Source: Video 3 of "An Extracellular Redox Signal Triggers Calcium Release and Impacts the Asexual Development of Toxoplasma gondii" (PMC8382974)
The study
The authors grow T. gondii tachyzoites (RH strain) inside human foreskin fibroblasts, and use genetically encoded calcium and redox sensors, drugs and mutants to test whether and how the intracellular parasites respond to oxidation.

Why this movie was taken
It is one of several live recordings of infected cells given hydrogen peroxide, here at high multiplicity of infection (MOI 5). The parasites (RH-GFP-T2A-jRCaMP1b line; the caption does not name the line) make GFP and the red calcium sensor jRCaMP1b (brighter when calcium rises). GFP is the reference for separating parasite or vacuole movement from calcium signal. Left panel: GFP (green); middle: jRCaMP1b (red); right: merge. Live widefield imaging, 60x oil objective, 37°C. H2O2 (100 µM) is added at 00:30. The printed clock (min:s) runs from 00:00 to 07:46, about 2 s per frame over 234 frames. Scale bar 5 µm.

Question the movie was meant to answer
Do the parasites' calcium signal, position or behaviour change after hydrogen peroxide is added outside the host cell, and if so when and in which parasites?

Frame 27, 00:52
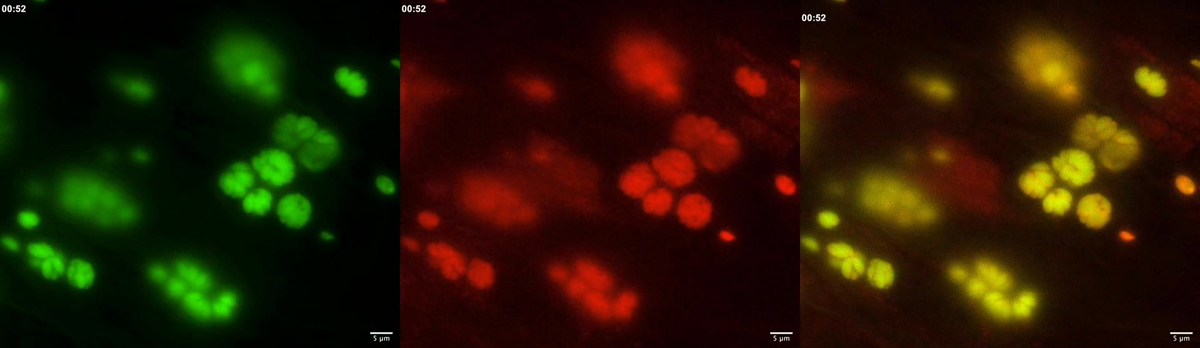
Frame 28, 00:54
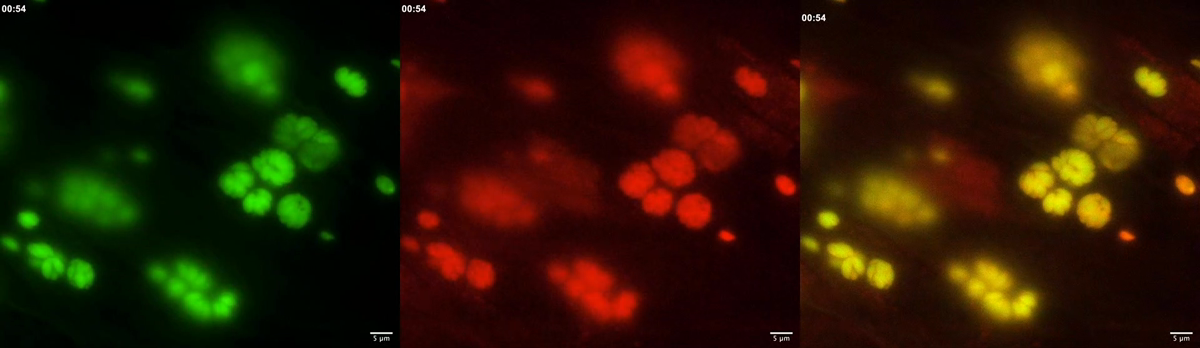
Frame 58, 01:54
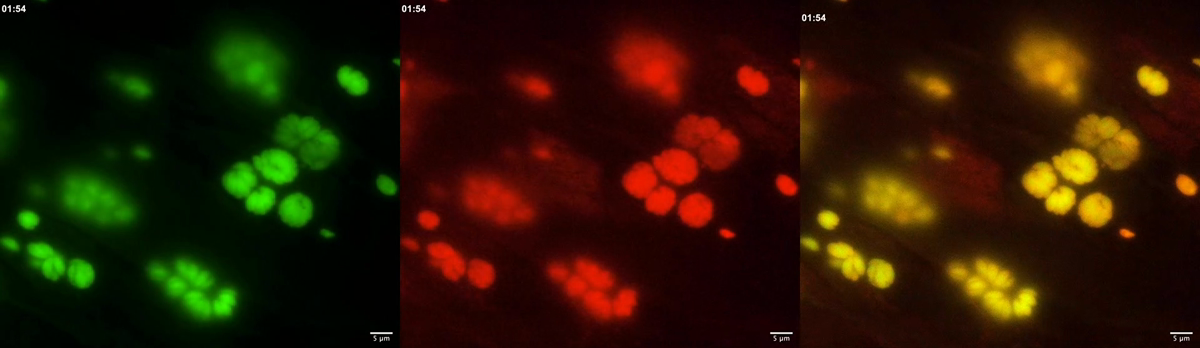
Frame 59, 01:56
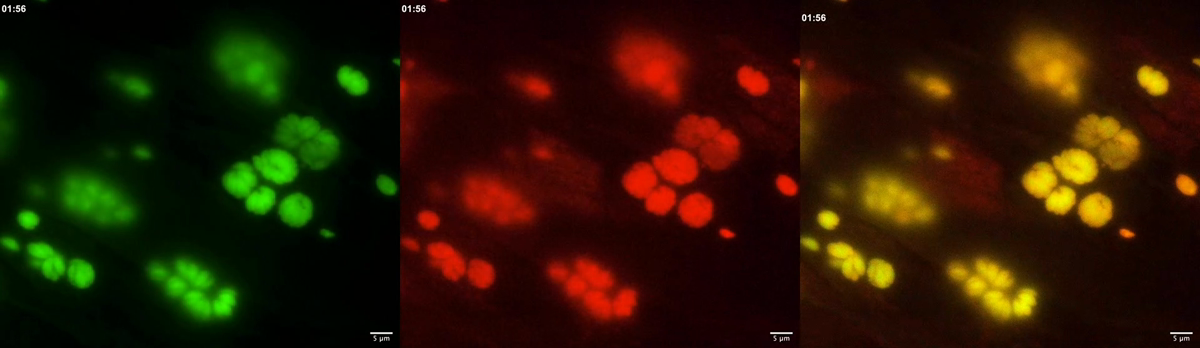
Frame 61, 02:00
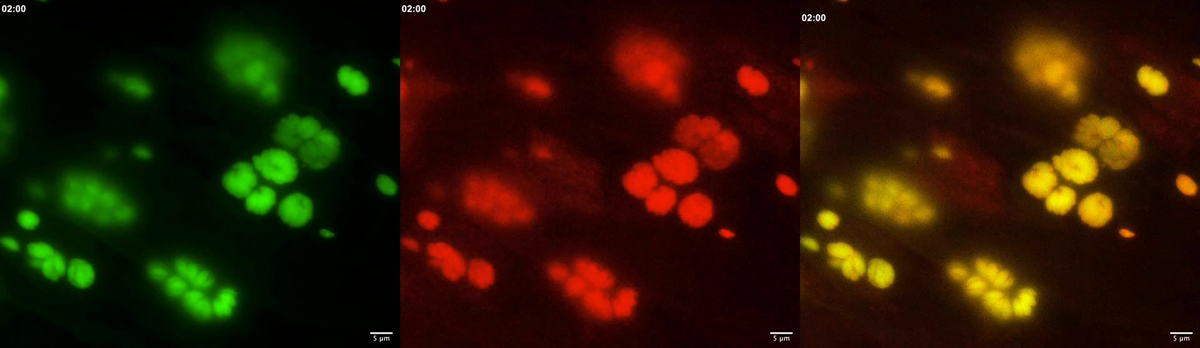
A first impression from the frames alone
One isolated parasite rises before peroxide, sinks while the others climb, then rises again as its neighbours break out. Seen: it is dim in jRCaMP1b at 00:00 to 00:12 and strongly sensor-rich by 00:26, before peroxide at 00:30. Its sensor balance then relaxes over about three minutes to a dim, less sensor-rich state at 03:58 to 04:12, while nearly all the rosettes gain. By 04:26 to 04:40 it is sensor-rich again, just as neighbouring vacuoles step up and open. The notes record both rises but not the decay between them. Inference: this cell could still clear calcium under peroxide, so the slow climb in rosettes would not be an unavoidable pump failure or a global sensor drift, and the second rise could answer a local cue. A spontaneous spike is also possible, because tachyzoites are known to show spontaneous calcium transients. Focus change in a tiny object is the main alternative.

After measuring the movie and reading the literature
One lone parasite's calcium peaks before peroxide
In one movie, one small lone Toxoplasma object out of 16 measured more than doubles its calcium-sensor signal before the stated peroxide addition, partly declines while the other 15 rise overall, and rises again as vacuoles across the field begin to open; the cause is untested.

What cannot be tested comes first. There are no raw images, z-stacks, host marker, untreated high-MOI movie or acquisition log, and neither other movie opened contains a lone parasite. Cause and mechanism are therefore open.

What is seen: among 16 measured objects, one small object beside the central rosettes more than doubles its red/GFP ratio before the stated addition at 30 s (2.39x; the next object 1.25x). GFP is flat, so focus does not explain it. The other 15 objects begin their main rise at 30-44 s and end 1.31-2.16 times higher. This one ends at 0.64 of its own early level.

The decay is the weakest part. Red alone falls 26%, but most of the ratio drop happens while GFP brightens 1.43-fold with refocusing. In steadier windows the fall is only about 9% red against 1% GFP, and 11% against 7%. Another small object under similar refocusing gained red along with GFP, so a real relative fall is likelier than not, about 75%. The low point is not "dim": it stays above the in-focus rosettes and about 1.7 times the starting value.

The second rise is clearer: from 252 to 264 s red gains 25% while GFP falls 4%. It coincides with a blurred vacuole across the field, and slightly leads three other objects, including the adjoining rosette. It belongs to a field-wide surge, though a local cue is not excluded.

Why the first rise happened is inference. Spontaneous calcium changes in single parasites are known; the nearest paper I opened cites them in gliding tachyzoites. This object does not glide. Part of the field moved about 0.5 µm at 8-20 s, raising the possibility of disturbance or early peroxide. But two vacuoles that moved equally did not rise.

The reader's inference is partly supported. One signal falling while 15 rise argues against global sensor drift, which the paper's flat water control already disfavours. That this parasite cleared calcium by working pumps is untested. It may be damaged, and whether it is inside a host cell is unknown.

The source paper does not report it in the text or figures examined, and its analysis excluded vacuoles with fewer than four parasites. What is left as new is a single non-gliding example that declines under peroxide and then rises again. Verdict: a real single-object exception of a known kind, with modest interest.

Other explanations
Peroxide arrived earlier than captioned (about 20%). For: field movement at 8-20 s and no comparable shift at 30 s; rosettes start at 30-44 s, almost without the lag seen in Figure 2A. Against: the printed time; all 15 other objects start at 30-44 s; Videos 1 and 2 show no clear shift at their stated additions. Untested without the log.

Mechanical disturbance or illumination onset as trigger (about 20%, overlaps the main account). For: onset within 8-14 s of the first frame and simultaneous movement. Against: at least two vacuoles moved equally without rising.

Focus or red/green focal offset makes the decay (about 25% for the decay alone, under 5% for the first rise, about 10% for the second). For: the fall is mainly during the GFP gain at 92-208 s and is small in the steadier windows. Against: red tracked GFP in one small control object.

Clipping or codec (about 3% for the whole pattern). Against: unsaturated skirt and slope traces keep the same shape.

Damaged parasite with poor calcium control (about 10%, compatible with the signal). For: small area, no visible gliding up to 04:40, ratio never back to start. Its fate after frame 150 is lost among egressing neighbours.

Second rise caused by the adjoining rosette opening (about 10%). Against: it starts several seconds before that rosette's red step and together with a vacuole across the field. The low rosette of the group shows GFP motion from 254 s, so a local cue is not excluded.

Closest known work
Nearest opened: PMC8683080 (passages). Cites Lovett and Sibley 2003 for oscillating calcium in gliding tachyzoites, and shows GCaMP6f fluctuations in individual gliding extracellular bradyzoites. Same: calcium changes in single parasites without added agonist. Left as new: one non-gliding parasite, a decline over minutes during peroxide, a second rise with the field.

PMC8382974 (source, opened). Same movie; slow vacuole rise and egress; not this object.

PMC4850295 (passages). Asynchronous single-parasite fluxes, rarely falls, in Enh1-treated parasites given zaprinast. Differs: drug-driven.

PMC9113570 (passages). Host cytosolic calcium rises before vacuole rupture in induced egress. Relevant only to the late surge.

PMC5349149 (passages). GCaMP6s in intracellular tachyzoites; no matching transient found.

Not read: PMC4646405 (unavailable) and Lovett and Sibley 2003. Either could contain a closer match.

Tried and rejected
- Focus as sole cause of both rises: rejected (GFP flat or slightly falling). Focus as cause of the decay: not rejected. My first statement that two GFP-steady windows prove the fall was too strong; the re-test gave only small differences.
- Saturation: unsaturated slope and skirt keep the shape, though the peak is underestimated.
- Codec start-up ramp: present in frames 1-2 of all objects, too small.
- Lateral jump: no signal at 76-78 s.
- Global display step at the second rise: five objects stay about flat at 252-264 s.
- Second clear example: none. The right-edge vacuole rises 1.25x early and dips 1.77 to 1.59 between about 90 and 150 s before recovering, but its sharpness halves and it clips. The tiny left object falls 11% from its 70-s peak but has no early rise and ends 1.31x up.
- Movement as trigger: moved vacuoles without a rise count against it.
- Dating peroxide by stage shift in Videos 1 and 2: no clear shift at addition.

